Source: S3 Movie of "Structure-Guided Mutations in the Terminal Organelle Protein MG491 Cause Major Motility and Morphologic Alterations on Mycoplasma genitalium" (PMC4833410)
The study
The authors solve the crystal structure of MG491, a proposed component of the wheel complex of the terminal organelle (a membrane protrusion involved in adhesion and gliding motility). They use the structure to design MG491 variants, put them into M. genitalium cells lacking the normal gene, and examine motility, cell shape and adhesion.

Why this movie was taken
It is one of a set of time-lapse films, one per strain, including wild type G37. Here a null strain (Δmg491) carries a transposon copy of mg491 in which the only cysteine, Cys87, is changed to serine (strain mg491-C87S). Cells were grown overnight on ibiTreat slides and filmed in fresh SP-4 medium at 37°C and 5% CO2 on an inverted microscope. Single panel, greyscale transmitted light (probably phase contrast); no fluorescent marker is described for this film. Methods give one image every 2 s for 2 min (61 frames). Scale bar 5 µm. No clock is printed.

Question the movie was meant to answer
Do cells with the Cys87-to-serine change glide on the surface, and if so, how many, how fast and how continuously?

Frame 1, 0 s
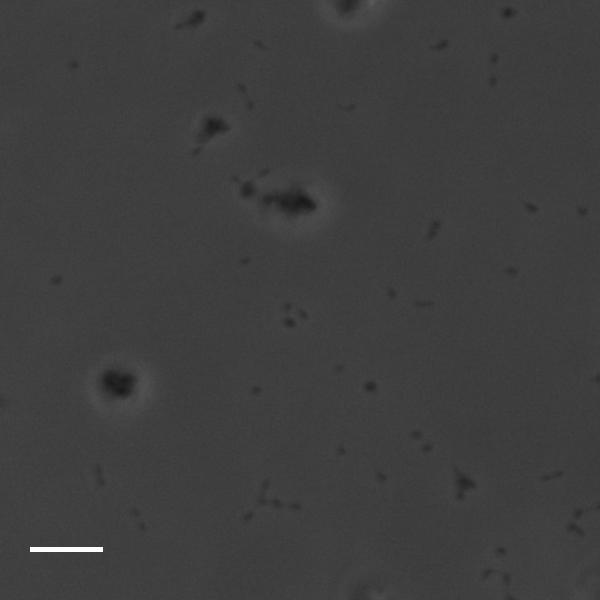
These are *Mycoplasma genitalium* cells, tiny wall-less bacteria that normally hold a surface and glide on it with a polar protrusion, the terminal organelle. In wild type, known from other work, adhesins (P140 and P110) on the organelle bind sialylated ligands on the surface, while an internal cytoskeletal core ends near the cell body in the wheel complex, which probably helps couple or power the motor. Cells travel organelle-first at roughly 0.1 µm/s, so a steady glider could cover many micrometres in two minutes. MG491 is a proposed wheel component. Here its only cysteine is serine, which asks whether that thiol, and any disulfide it might form, is needed for gliding.

After overnight growth the strain is sparsely settled: single cells about a micrometre or less long, pairs, short branched strings and a few thick, haloed clumps that probably rise out of the focal plane. Many single cells and pairs are in focus at one level, consistent with adhesion. Some look elongated or tapered, but the organelle is not resolved, so neither its integrity nor cell polarity can be judged. The pairs could be dividing cells, unseparated sisters or neighbours that met. One frame cannot show gliding; the isolated cells are the ones to follow.

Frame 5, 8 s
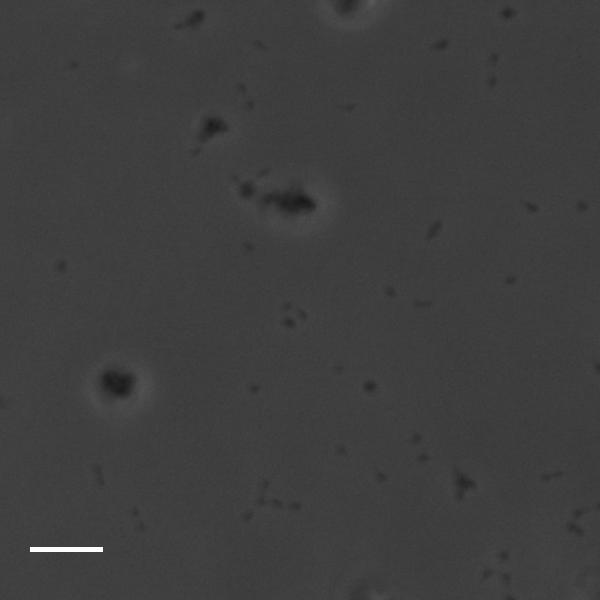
Several C87S cells are gliding, so the motor can work without the Cys87 thiol. Two isolated cells, one at the far left and one below the elongated clump, each end about 1 µm from where they began, in steps of roughly 0.2–0.3 µm between images. That is about 0.14–0.15 µm/s, close to the 0.15 µm/s reported for wild type (PMC2759538). A lone cell in the right half heads the opposite way at about 0.12 µm/s, bending clockwise as viewed, while the cell below the clump bends anticlockwise. Opposed headings beside fixed neighbours argue against medium flow or stage drift, and steady progress argues against Brownian jiggling.

In one loose pair, one member moves about 0.7 µm and its partner much less, slightly widening their gap; they are probably not rigidly joined. The cell beside the round clump moves only about 0.1 µm.

Most cells, including the branched strings and aggregates, stay put. They may be pausing, immotile, or held by neighbours with competing organelles; 8 s cannot separate these. The leading organelle remains unresolved, so its role in pulling these cells is inferred from other work.

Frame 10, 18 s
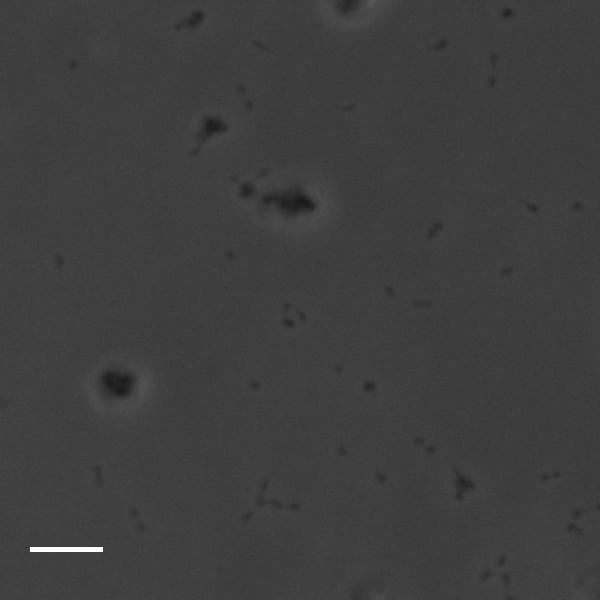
The C87S motor keeps running and can steer: the single cell below the elongated clump follows a tight, smooth arc, first moving away along the clump and then bending back from it. It covers about 1.8 µm of path in 10 s (near 0.18 µm/s) without an obvious stop. A curved track with regular steps fits a surface-gripping organelle held at an angle to the body, though that geometry is a guess here.

The lone cell in the right half also circles, covering about 1.1 µm of path (0.11 µm/s) but in the opposite, clockwise sense, so turning direction differs between cells. The far-left cell brakes sharply, falling from about 0.14 to 0.04 µm/s and advancing only 0.4 µm. The cell beside the round clump shifts about 0.3 µm, the slow creep of a weak or poorly released glider. In the loose pair near the triangular clump, one member swings around its nearly still partner and closes the gap from about 1.4 to 1 µm, which suggests independent gliding or a flexible tether.

Strings and clumps remain fixed. The thin links within them look clearer, probably from a small focus change rather than growth.

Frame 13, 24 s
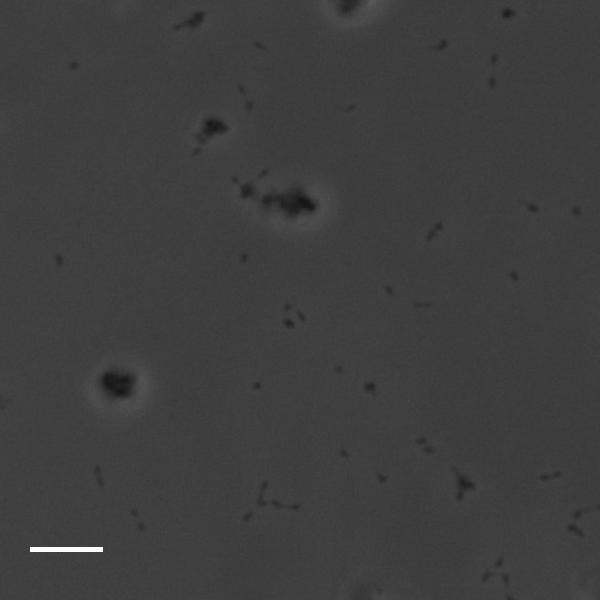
The C87S motor is still driving continuous, curved gliding. The cell below the elongated clump runs about 1.2 µm of path in 6 s (near 0.2 µm/s) in even steps, turning through roughly 90° until it heads back toward the clump. It keeps the same turning sense as in its earlier arc, so it is tracing a tight loop well under 2 µm wide. Random jostling would not hold one handedness; a persistent bend between organelle and body probably would, as is proposed for circling wild-type cells.

The lone cell in the right half covers about 0.7 µm of its own clockwise loop (0.12 µm/s). The single at the right edge moves about 0.4 µm as its long axis swings. Meanwhile two gliders stop: the far-left cell moves under 0.15 µm in 6 s, and the lower member of the loose pair drops from about 0.13 to 0.02 µm/s, leaving a gap of about 0.8 µm. Neither drifts away, so both probably stay attached. The cell beside the round clump creeps 0.13 µm. Strings and large clumps remain anchored, so activity is still confined to a minority of cells.

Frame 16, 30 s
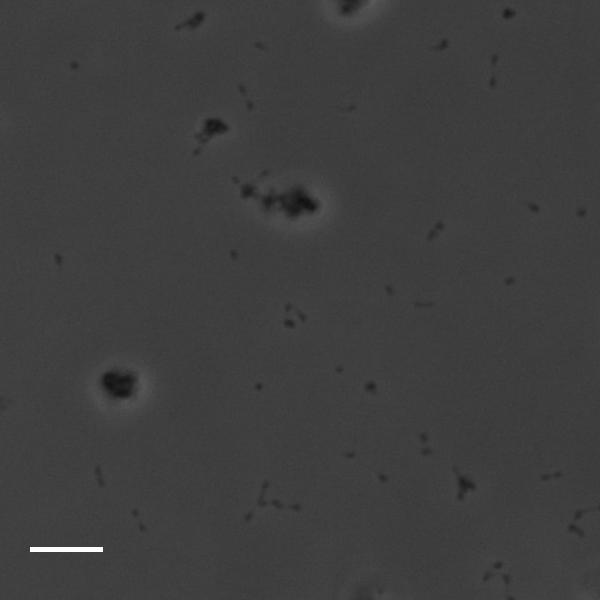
The C87S motor keeps working through repeated turning. The cell below the elongated clump covers about 1.2 µm of path in 6 s, still near 0.2 µm/s. It first heads toward the clump, then veers across its approach and away again, turning well over 90° with no visible stop. Its net displacement is only about 0.8 µm, so circling spends much of its travel locally. That persistence supports a stable asymmetry between organelle and body, though neither is resolved.

A motor also switches on. The lone cell left of the loose pair, still until about 26 s, now steps off at about 0.1 µm/s and covers nearly 0.5 µm while its long axis swings round. The lone cell in the right half keeps its clockwise circling at 0.1 µm/s, and the right-edge single shifts about 0.4 µm. The far-left cell stays stopped. In the loose pair both members shift only about 0.25 µm, rotating the pair by some 25° and reopening the gap to 1 µm, which argues against steady convergence.

The cell beside the round clump barely creeps, and the strings and clumps hold fast.

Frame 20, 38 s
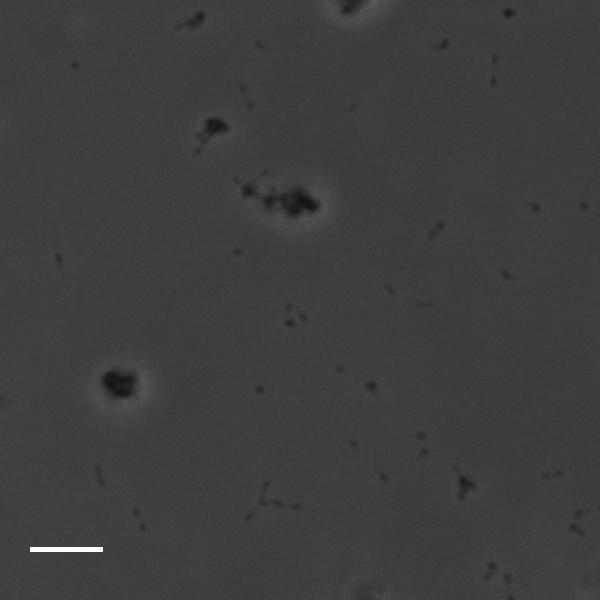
The C87S motor keeps the cell below the elongated clump circling in place. It covers about 1.4 µm of path in 8 s (near 0.17 µm/s) through roughly three-quarters of a loop only about half a micrometre across, ending some 0.3 µm from its start. The turning sense holds, so the strongest thrust seen here yields little net travel, which fits a fixed bend between organelle and body.

The lone cell left of the loose pair now clearly glides, covering about 0.9 µm as it curves the same way and swings its long axis round. The two singles in the right half each move about 0.5 µm, one turning clockwise and slowing, the other turning anticlockwise. The far-left cell and the lower member of the loose pair remain stopped but in place. The cell beside the round clump creeps about 0.25 µm, so its motor is probably weak or its grip slow to release.

Near the arched group below the triangular clump, a separate cell glides about 0.5 µm past the arch, leaving one arch cell and nearing the other, while both stay put. It was never visibly part of the string. Large clumps stay put.

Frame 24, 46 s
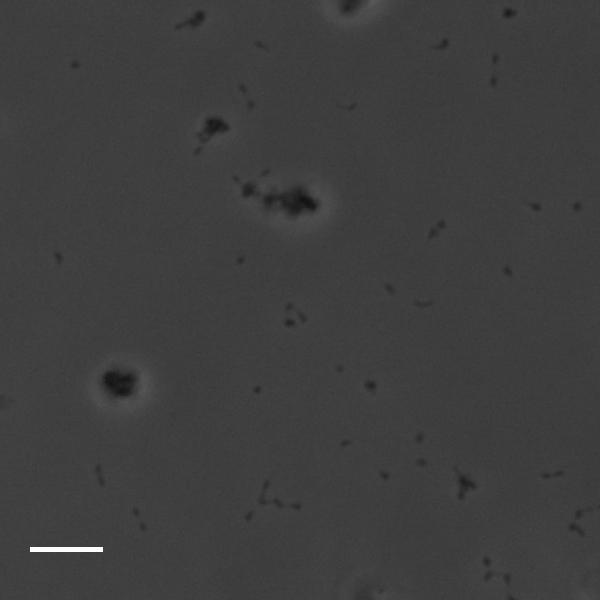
The C87S motor is still turning out steady, curved gliding. The cell below the elongated clump covers about 1.2 µm of path in 8 s (roughly 0.14 µm/s) in even steps, bending through about half a loop, yet ends only about 0.6 µm from its start. The lone cell left of the loose pair advances a similar 0.65 µm, its long axis swinging as it goes, so it is now a repeat glider.

In the loose pair, the lower member restarts at about 40 s after some 20 s at rest, going straight to 0.12 µm/s. It moves off by about 0.75 µm while its partner shifts about 0.2 µm, widening the gap from about 1.1 to 1.7 µm. After repeated closing and reopening, this favours independent gliding, though a stretchy tether remains possible.

The right-edge single moves about 0.5 µm in a tight anticlockwise loop. The clockwise circler in the right half winds down, covering only 0.35 µm at under 0.05 µm/s. Near the arched group, the free cell advances another 0.5 µm while its neighbours hold. The far-left cell is still stopped, the cell beside the round clump creeps 0.2 µm, and large clumps stay anchored.

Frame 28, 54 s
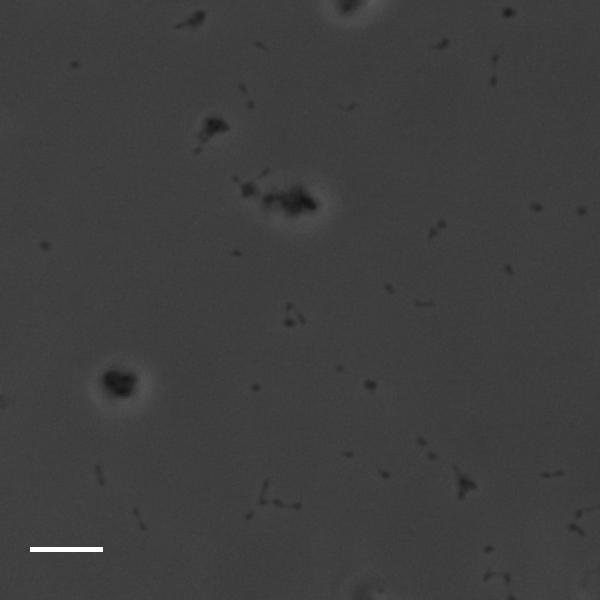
The C87S motor restarts at full speed in the far-left cell, which had hardly moved since about 10 s. Between 46 and 48 s it goes from about 0.01 to 0.15 µm/s in a single image, then advances about 1.2 µm in even steps along a gently curved track. Its machinery evidently stayed usable through more than half a minute at rest. Tight circling is not obligatory in this strain either; organelle-body geometry probably varies between cells.

Two other cells slow. The circling cell below the elongated clump covers about 0.9 µm, still turning the same way, but its steps shrink from about 0.3 to 0.1 µm, perhaps toward a pause. The clockwise circler in the right half comes to rest by about 54 s.

Near the arched group, the free cell glides about 0.9 µm along a clockwise curve, widening its gap from one arch cell from about 1 to 1.9 µm. In the loose pair, the lower member swings about 0.9 µm and closes the gap to 1.2 µm. The lone cell to its left glides about 0.9 µm in a curve. The cell beside the round clump barely creeps; large clumps stay anchored.

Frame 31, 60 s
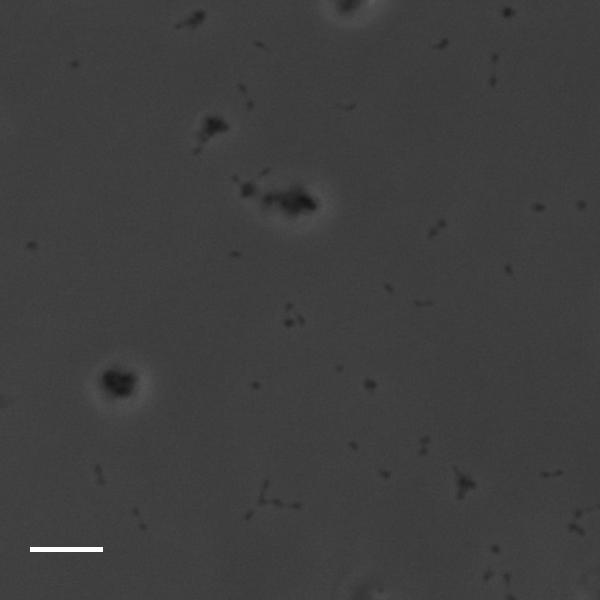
The C87S motor now stops in one cell while running on in another. The circling cell below the elongated clump moves only about 0.1 µm in 6 s and is essentially paused after roughly 50 s of turning. It stays in place rather than drifting or jiggling, so it probably remains attached, with the motor idle or adhesins slow to release. The far-left cell advances about 0.95 µm in even steps (near 0.16 µm/s) along its gentle anticlockwise curve, so the pause is individual, not a response to shared conditions. The clockwise circler in the right half stays at rest.

The lone cell left of the loose pair follows about 0.85 µm of arc, its long axis swinging round, again in its usual turning sense. In the loose pair, the lower member swings about 0.65 µm past its slower partner, narrowing the gap to 0.8 µm. The free cell near the arched group moves another 0.5 µm of its clockwise curve, and the right-edge single about 0.4 µm. In the arch itself, the thin bridge between the two cells can no longer be followed right across, though focus is softening. The cell beside the round clump still creeps; large clumps hold fast.

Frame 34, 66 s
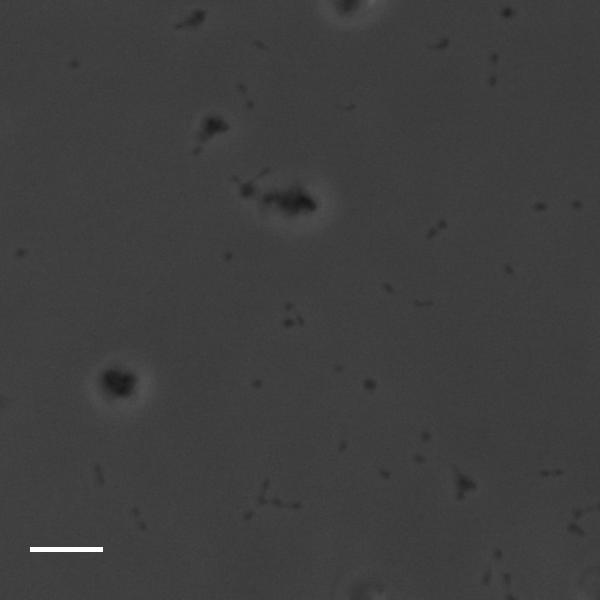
The C87S motor restarts in the cell that had paused. The circling cell below the elongated clump moves off in growing steps, roughly 0.1, then 0.2 µm and a little more per image, while its long axis swings round. Its stop was therefore a brief, reversible pause, with the attachment and propulsion machinery still usable. Whether the motor idled or adhesins were slow to let go remains unknown. The far-left cell never slows, advancing another 0.9 µm in even steps (0.15 µm/s) as its track bends gently, so start and stop timing is again set within each cell. The former clockwise circler in the right half has not restarted.

In the loose pair, the lower member glides about 0.6 µm away while its partner shifts about 0.3 µm, reopening the gap from 0.8 to about 1.6 µm, which further favours independent gliding. The lone cell to its left covers about 0.7 µm as its long axis rotates. The free cell near the arched group and the right-edge single move only 0.3–0.4 µm. The cell beside the round clump still creeps, and large clumps stay anchored.

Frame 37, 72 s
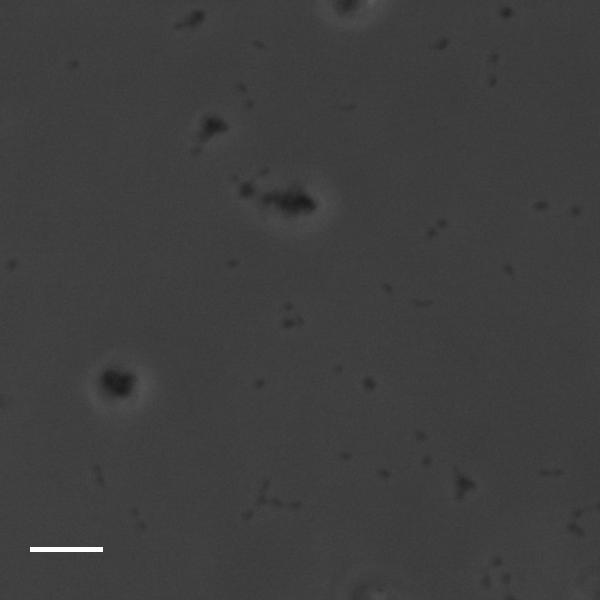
The C87S motor is going again in the circling cell below the elongated clump, so the earlier stop was only a pause. This cell covers about 0.65 µm of path (near 0.11 µm/s), bending from straight away from the clump to a course alongside it. The lone cell left of the loose pair traces about 0.9 µm of a similar arc in the same turning sense, and the far-left cell curves that way too, about 1 µm at 0.17 µm/s. The free cell near the arched group bends the opposite way, clockwise, as it advances 0.6 µm back toward the arch. Each cell thus keeps its own handedness, which fits an organelle-body asymmetry set cell by cell rather than one shared by the strain.

In the loose pair, the lower member glides about 0.6 µm past its partner, leaving them about 1.8 µm apart, so any tether would have to be long. The right-edge single moves about 0.5 µm, and the cell beside the round clump creeps. Large clumps hold; the fading of their thin links is probably defocus. In the arch, however, one cell has itself shifted a few tenths of a micrometre since its bridge faded, so that link may really have parted.

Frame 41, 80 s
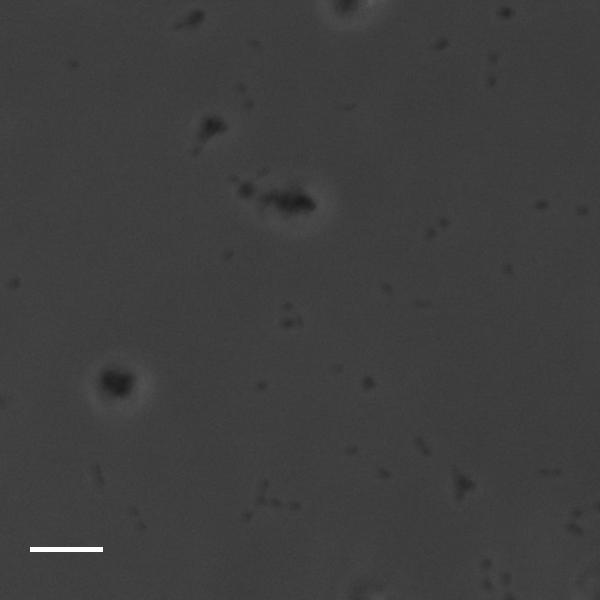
The C87S motor brings the circling cell below the elongated clump through about another half loop, from a course alongside the clump to heading toward it and then turning past it. It covers about 1.4 µm of path in 8 s (0.17 µm/s), with only 0.6 µm of net travel. Its speed is back near the pre-pause value, so stopping left no lasting defect. The far-left cell makes another 1.3 µm at the same speed on a much wider anticlockwise curve. The two probably differ in steering rather than thrust.

In the arched group, one arch cell moves away from its former partner, now more than half a micrometre below its original place with no bridge visible. Its own motor or a released tension could move it. The free cell continues its clockwise curve nearby for 0.7 µm. Near the upper edge, a small elongated cell that had been still begins to swing its tail end round.

In the loose pair, the lower member curves back about 0.9 µm and the upper shifts about 0.4 µm, closing the gap from 1.8 to 0.9 µm. Such repeated approach fits two local circlers, though a long, flexible tether is still possible. The lone cell to their left slows to about 0.05 µm/s, then takes one longer step. The right-edge single advances 0.6 µm. Large clumps stay anchored.

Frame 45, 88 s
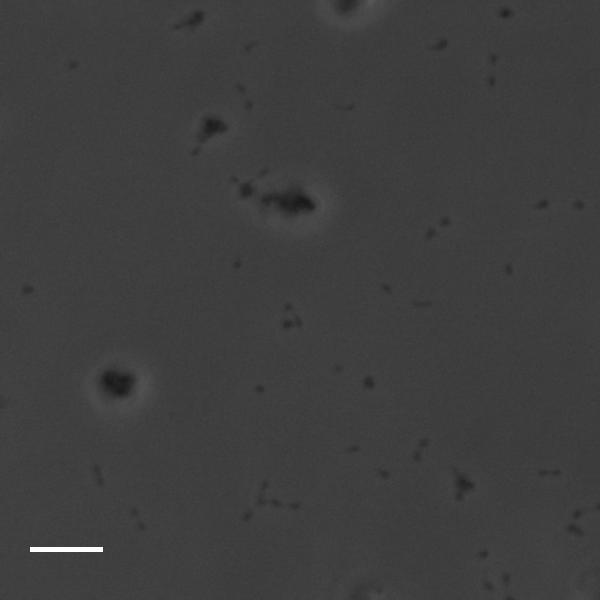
The C87S motor starts up in another cell. The small elongated cell near the upper edge, still for over a minute, glides about 0.6 µm with its darker end in front, turning anticlockwise by some 80°. Its body follows the turn, as expected when the organelle end leads, though the organelle itself is unresolved.

The circling cell below the elongated clump makes even steps of about 0.3 µm, 1.2 µm of path in 8 s (0.15 µm/s), and turns somewhat over 90° in its usual sense, from leaving the clump to running alongside it. The far-left cell covers about 1.1 µm at a similar speed while its track bends by some 70° in the same sense, so it is on a wide loop; the two may differ in degree of bend.

The free cell near the arched group carries on round its clockwise loop for about 0.7 µm, away from the arch cells. The loose pair's axis rotates by about 55° while the gap stays near 1 µm. The lone cell to its left shifts only 0.2 µm and appears paused. The right-edge single advances about 0.5 µm; the cell beside the round clump creeps. The thin links within clumps reappear as focus returns, but the bridge in the arch does not, so that link was probably lost.

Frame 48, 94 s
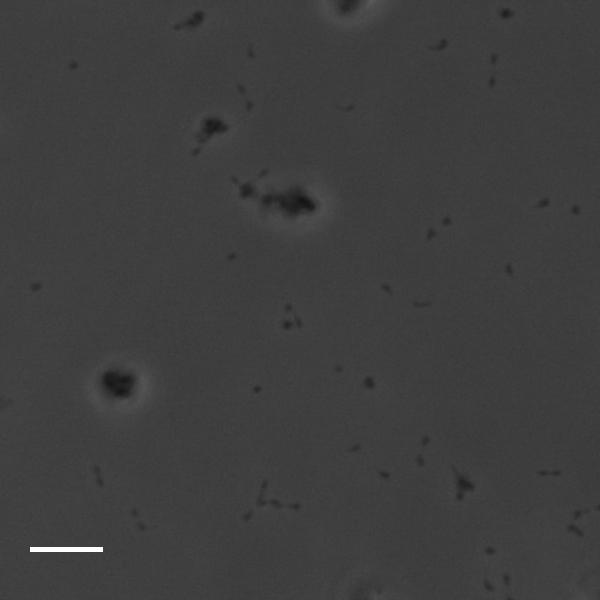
The C87S motor keeps thrust in the circling cell below the elongated clump. It covers about 0.9 µm of path in 6 s (0.15 µm/s), first toward the clump and then swinging roughly 90° to run alongside, in its usual turning sense. The persistent handedness again fits a fixed asymmetry between organelle and body. The far-left cell slows to about 0.09 µm/s (0.5 µm), so thrust also varies within a cell, not only between cells.

The small elongated cell near the upper edge glides on for about 0.5 µm at 0.08 µm/s, swinging its long axis further round with its darker end still leading. The whole body has shifted, so it is gliding through a turn rather than only pivoting on one attached end.

The loose pair reopens from about 1 to 1.5 µm, mostly because the lower member moves off. The lone cell to its left stays nearly still, supporting a pause. The free cell near the arched group and the right-edge single each advance 0.4–0.5 µm; the cell beside the round clump creeps about 0.2 µm. Strings and large clumps stay anchored.

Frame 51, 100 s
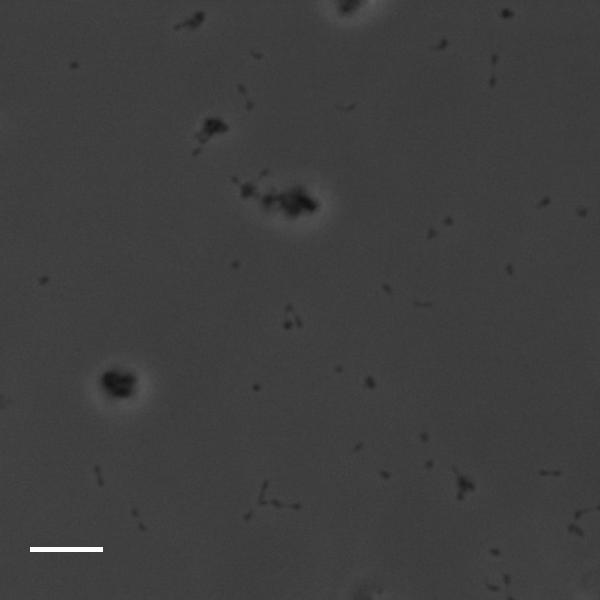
The C87S motor still delivers full thrust in the circling cell below the elongated clump. It covers about 1.0 µm of path in 6 s (0.16 µm/s), first leaving the clump and then swinging through more than 90°, in its usual turning sense, to run alongside it. The far-left cell advances about 0.7 µm (0.12 µm/s) with uneven steps and no stop. Its slowing was therefore a modulation of speed, perhaps from varying adhesin grip or motor output, rather than the start of a pause.

The small elongated cell near the upper edge swings its long axis by more than 45° again and shifts about 0.5 µm. Its trailing end now lies near where its darker end was, which favours gliding through a turn over pivoting on one attached end.

In the loose pair, the lower member moves about 0.6 µm, reopening the gap to 1.9 µm. The lone cell to its left stays still until the last image, when it takes a first step of about 0.15 µm. The arch cell that lost its bridge shifts about 0.35 µm and lies stretched into a new orientation, while the right-edge single advances 0.5 µm. The cell beside the round clump barely creeps, and large clumps stay anchored.

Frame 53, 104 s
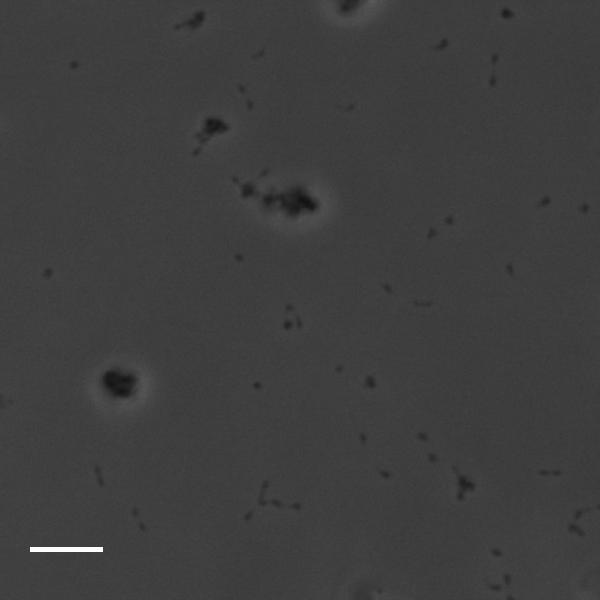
The C87S motor is back at full speed in another cell: the lone cell left of the loose pair, nearly still from about 82 to 98 s, glides about 0.7 µm in 4 s (0.18 µm/s) as its long axis swings toward its new heading. Reversible stopping is therefore common among these gliders, although idle motor and slow adhesin release still cannot be told apart.

The circling cell turns from running obliquely to heading toward the elongated clump, covering about 0.55 µm of path (0.14 µm/s). The far-left cell recovers to about 0.15 µm/s in two even steps, which supports a passing modulation rather than failing thrust.

In the loose pair, the lower member swings back about 0.45 µm, narrowing the gap from 1.9 to 1.6 µm. The small elongated cell near the upper edge moves about 0.25 µm, near its usual slow pace of 0.06–0.1 µm/s, and keeps turning the same way along its curved path. The right-edge single advances about 0.35 µm, while the free cell near the arched group nearly halts; the cell beside the round clump creeps, and large clumps stay anchored.

